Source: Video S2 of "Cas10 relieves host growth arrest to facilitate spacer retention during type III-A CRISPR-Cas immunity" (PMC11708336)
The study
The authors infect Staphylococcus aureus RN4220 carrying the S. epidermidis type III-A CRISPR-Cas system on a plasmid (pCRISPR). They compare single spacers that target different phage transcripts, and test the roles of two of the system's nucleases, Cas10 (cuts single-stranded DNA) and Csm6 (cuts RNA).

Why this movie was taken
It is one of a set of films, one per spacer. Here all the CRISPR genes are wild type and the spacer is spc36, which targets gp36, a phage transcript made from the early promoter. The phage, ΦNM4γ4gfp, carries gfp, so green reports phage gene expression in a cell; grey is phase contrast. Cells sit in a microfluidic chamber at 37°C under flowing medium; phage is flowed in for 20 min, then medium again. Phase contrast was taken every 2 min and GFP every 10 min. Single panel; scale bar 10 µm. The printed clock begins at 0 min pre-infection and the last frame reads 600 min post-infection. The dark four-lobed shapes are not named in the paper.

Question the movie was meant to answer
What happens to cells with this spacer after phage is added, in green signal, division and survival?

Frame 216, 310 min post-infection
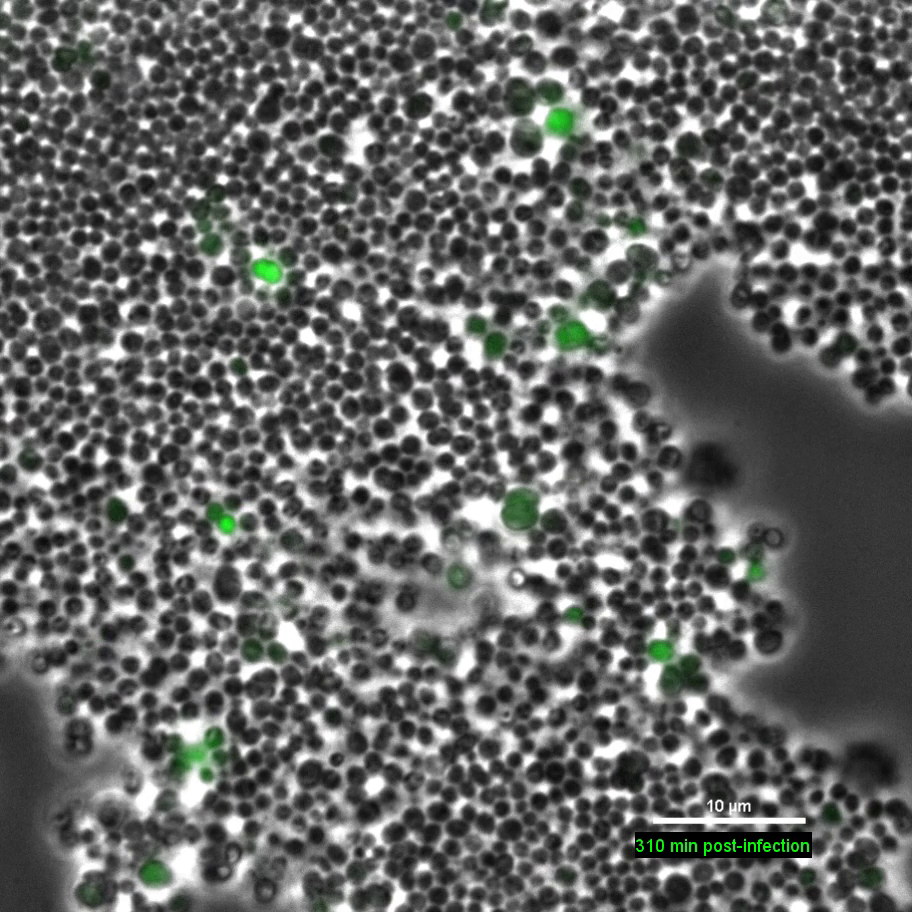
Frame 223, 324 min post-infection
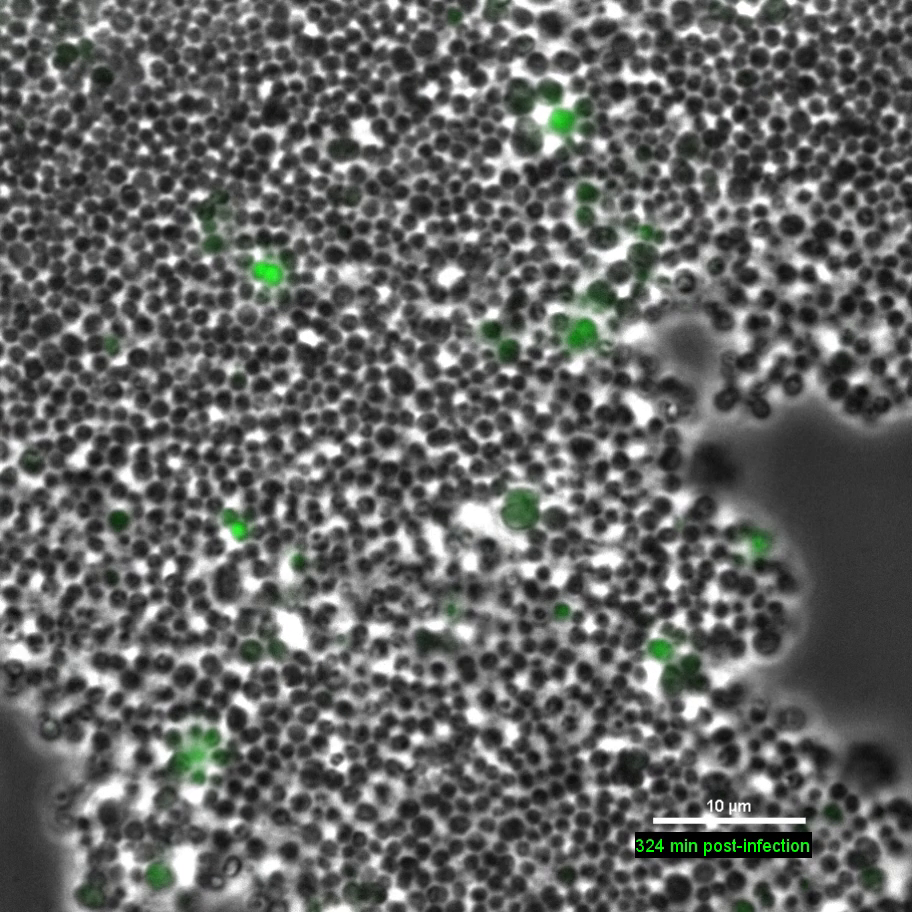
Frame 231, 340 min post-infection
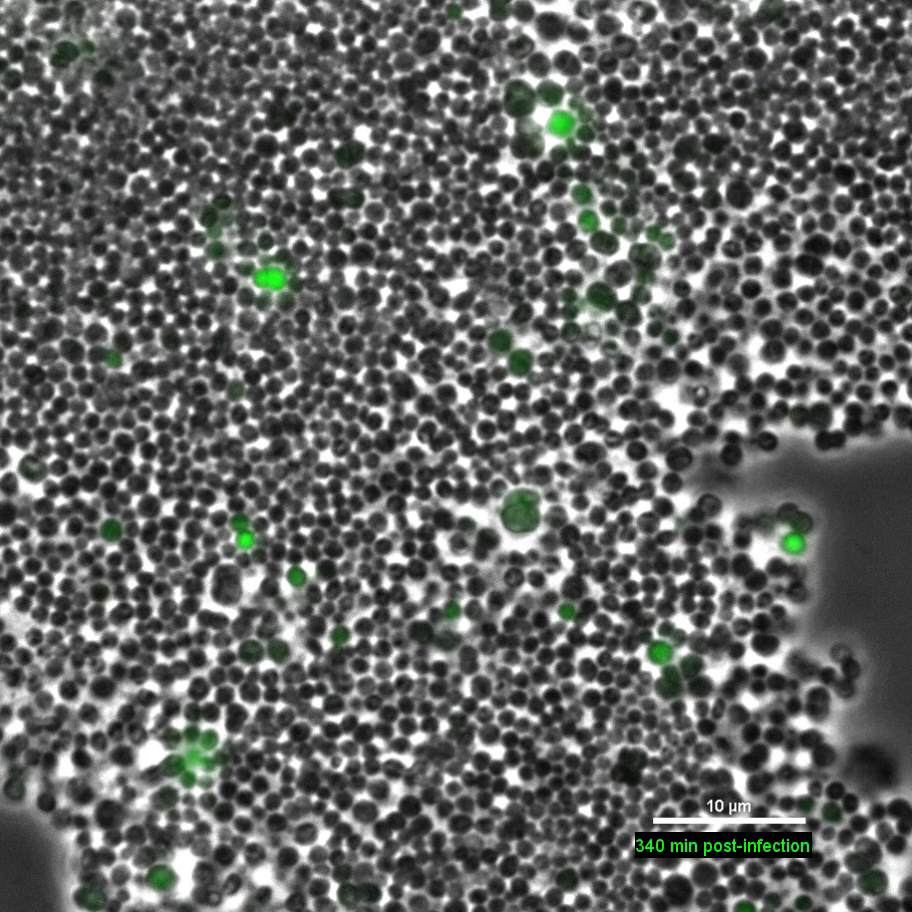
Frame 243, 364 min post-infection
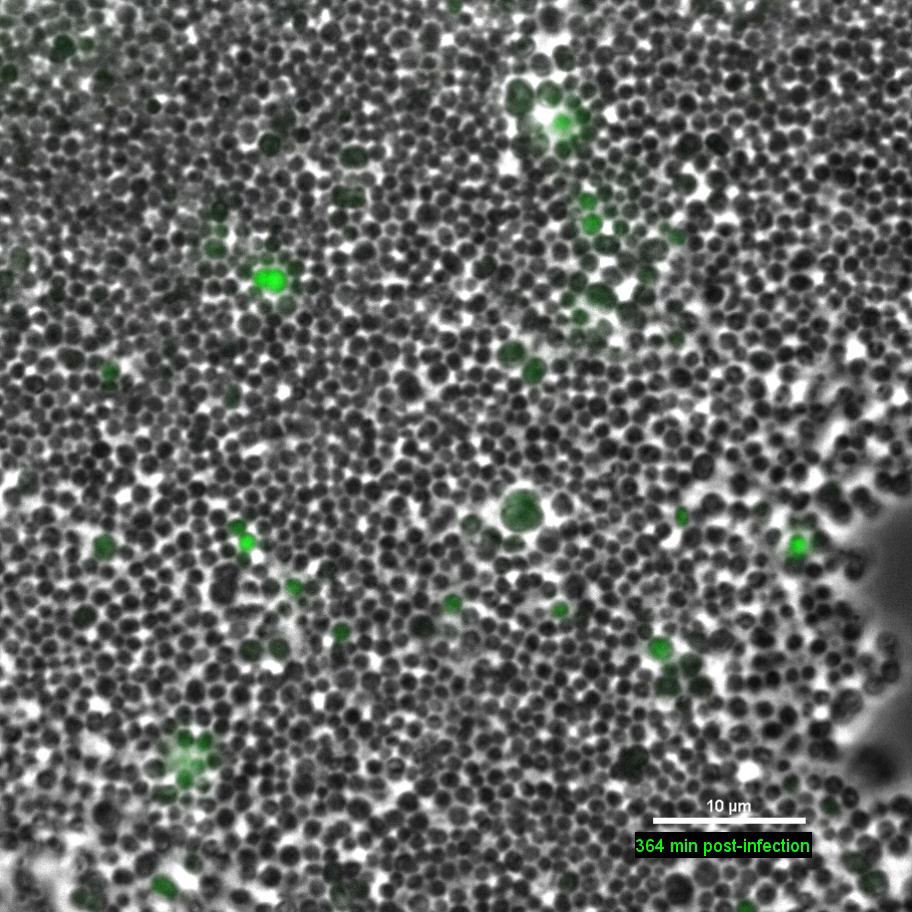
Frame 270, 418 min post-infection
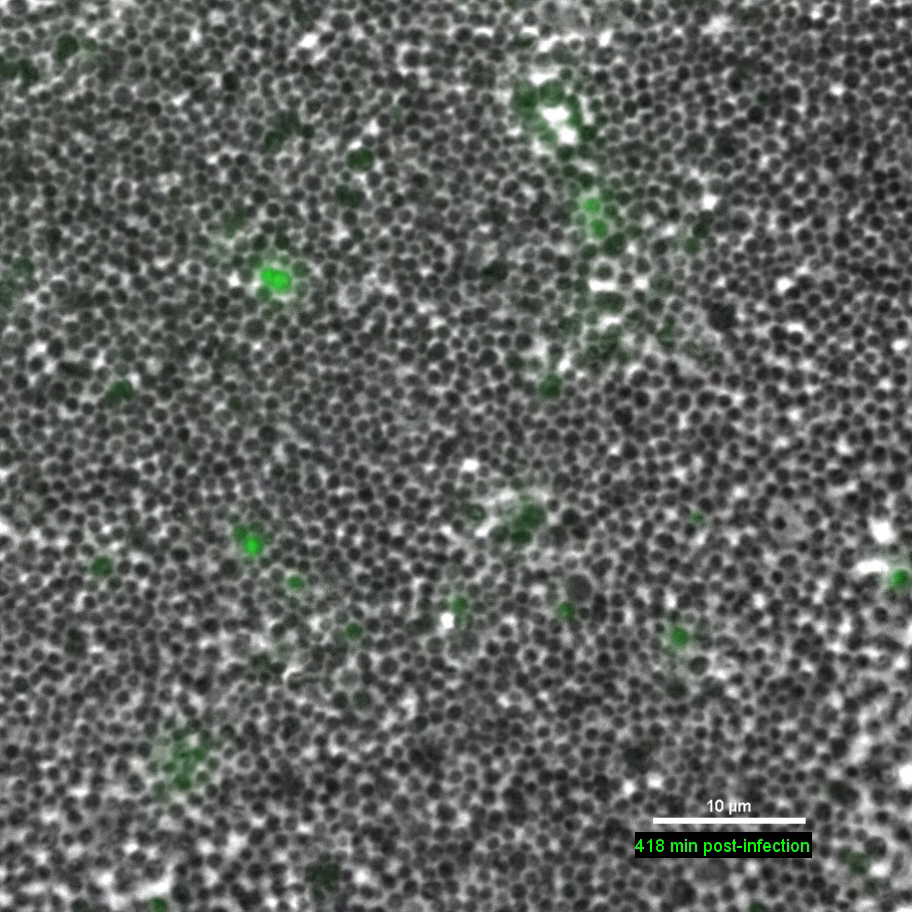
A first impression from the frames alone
A giant arrested cell may break up into several daughters after hours rather than simply collapse. Seen: the cell is round with faint internal lines at 324-372 min. By 394 min its outline is irregular, and at 414-418 min weak GFP marks several smaller dark lobes beside a bright gap. Its GFP is not lost abruptly, unlike the emptied cell at 326-328 min. Inference: delayed multiple septation followed by separation would produce this and would mean that very long arrest can be reversible. Collapse, tilt, or neighbours sliding over it remain possible.

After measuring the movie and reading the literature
Giant cell is squeezed, not seen to divide
A swollen, phage-infected Staphylococcus cell that seems to fall apart into daughters is more likely one two-lobed cell squeezed and partly covered by a crowd of growing neighbours, and its clearest apparent daughter is a separate cell that had moved in beside it about an hour earlier.

Could a very large, green, phage-infected Staphylococcus cell recover late by breaking into several daughters? The deciding tests, a z-stack and DNA and viability dyes, cannot be run on this film, and there is one such cell, so cause stays inferred.

The change in shape is real. The cell's total green peaks near 170-180 min and then fades as it swells. At 334-358 min it is compact, with a notch and one cross-line. From 386 min its left edge becomes ragged, and by 400-418 min its upper lobe has lost its outline beside a bright gap.

The reading as daughters does not hold: 0 of 1 cells gives a resolved daughter. The two-lobed outline is already there at about 258-278 min. The clearest 'daughter', the dark greenish lobe below, is another cell that settles there across a bright gap at 344 min, as cells below rearrange, and is followed until it touches the giant. A lobe count shows no rise at the claimed time: 2-5 at 324-348 min, 1-2 at 356-404, then 2 at 412-436 including that neighbour. The same detector does find a true case, 1 of 1: a dim swollen cell above the giant goes from one or two to four to six round lobes between 194 and 242 min. The giant stays mainly one flattened green body to about 560 min, and green in a fixed box shows no step.

Timing points to crowding: open space round the cell falls from 0.40 at 360 min to 0.07 at 420. Evidence against this reading is that the upper lobe truly fades, tight-box green falls from 40.5k to 31.2k, and focus was nearly as soft at 320-330 min with the outline intact; lobe counts and green maxima rise noisily after 430-444 min. Partial collapse of the upper lobe is therefore a serious rival, and one late fission with a hidden half is not excluded.

In four other movies no giant is seen to break up, but only two comparable giants were found, both in Video S3, and one could not be resolved.

The paper shows this cell in Fig 1F to 378 min, just before the event. It reports that spc36 cells stall briefly and proliferate, that about 44% of sorted arrested spc47 cells regrow, and that overgrowth hid the fate of single cells in the spc47 film. Figs 2D, 3C and S1F add no break-up. Reversible arrest is thus already reported, and this cell adds no sound evidence for it.

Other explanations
1. Partial collapse or slow leakage of the upper lobe, lower lobe intact: about 22%. For: the upper lobe fades to an arc, a bright gap forms where it was, tight-box green falls. Against: no step in the wider box, though that box would keep locally spread green.
2. Delayed separation of the two old lobes (one fission), the upper daughter then hidden: about 8%. For: notch and cross-line. Against: no round upper daughter is resolved.
3. Multiple septation into several live daughters (first reader): about 3%. For: irregular outline; later noisy rise in minima and green maxima. Against: 0 daughters resolved, lobe count does not rise at the claimed time, body persists to about 560 min, and 1 of 1 dividing swollen neighbours looks quite different.
Compression artefact: blocky green may tint neighbours.

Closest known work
Nearest: PMC11708336 (opened; source). Same: this cell in Fig 1F; regrowth of sorted, arrested spc47 cells. Differs: no multi-daughter break-up described. PMC10888962 (opened at passages; preprint): same statements, including that overgrowth hides single-cell fate. PMC6168285 (opened at passages): enlarged S. aureus cells on GpsB overproduction; not phage or recovery. Other search hits were judged by title and opening only; none described giant arrested cocci splitting into several daughters. Left as new: nothing that the pixels establish.

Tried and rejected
Phase-dark area segmentation fails after 394 min by merging with neighbours (solidity about 0.75) and was not used for size. GFP maxima counts are noisy after 430 min, when green background rises by 2.5-4.5 levels. Other swollen green cells: the brightest fades and leaves a bright gap at 364-410 min, with small green cells next to it whose origin I could not settle, so it is ambiguous; the other two crops drifted off target. Reference green cells: tracks jumped before 360 min; later values show no large common step. Kymograph shifts with stage drift. Phase-fluorescence misregistration occurs at some frames (238, 288 min), not obviously at the event. Focus loss as sole cause rejected: equally soft frames at 320-330 min show an intact outline.

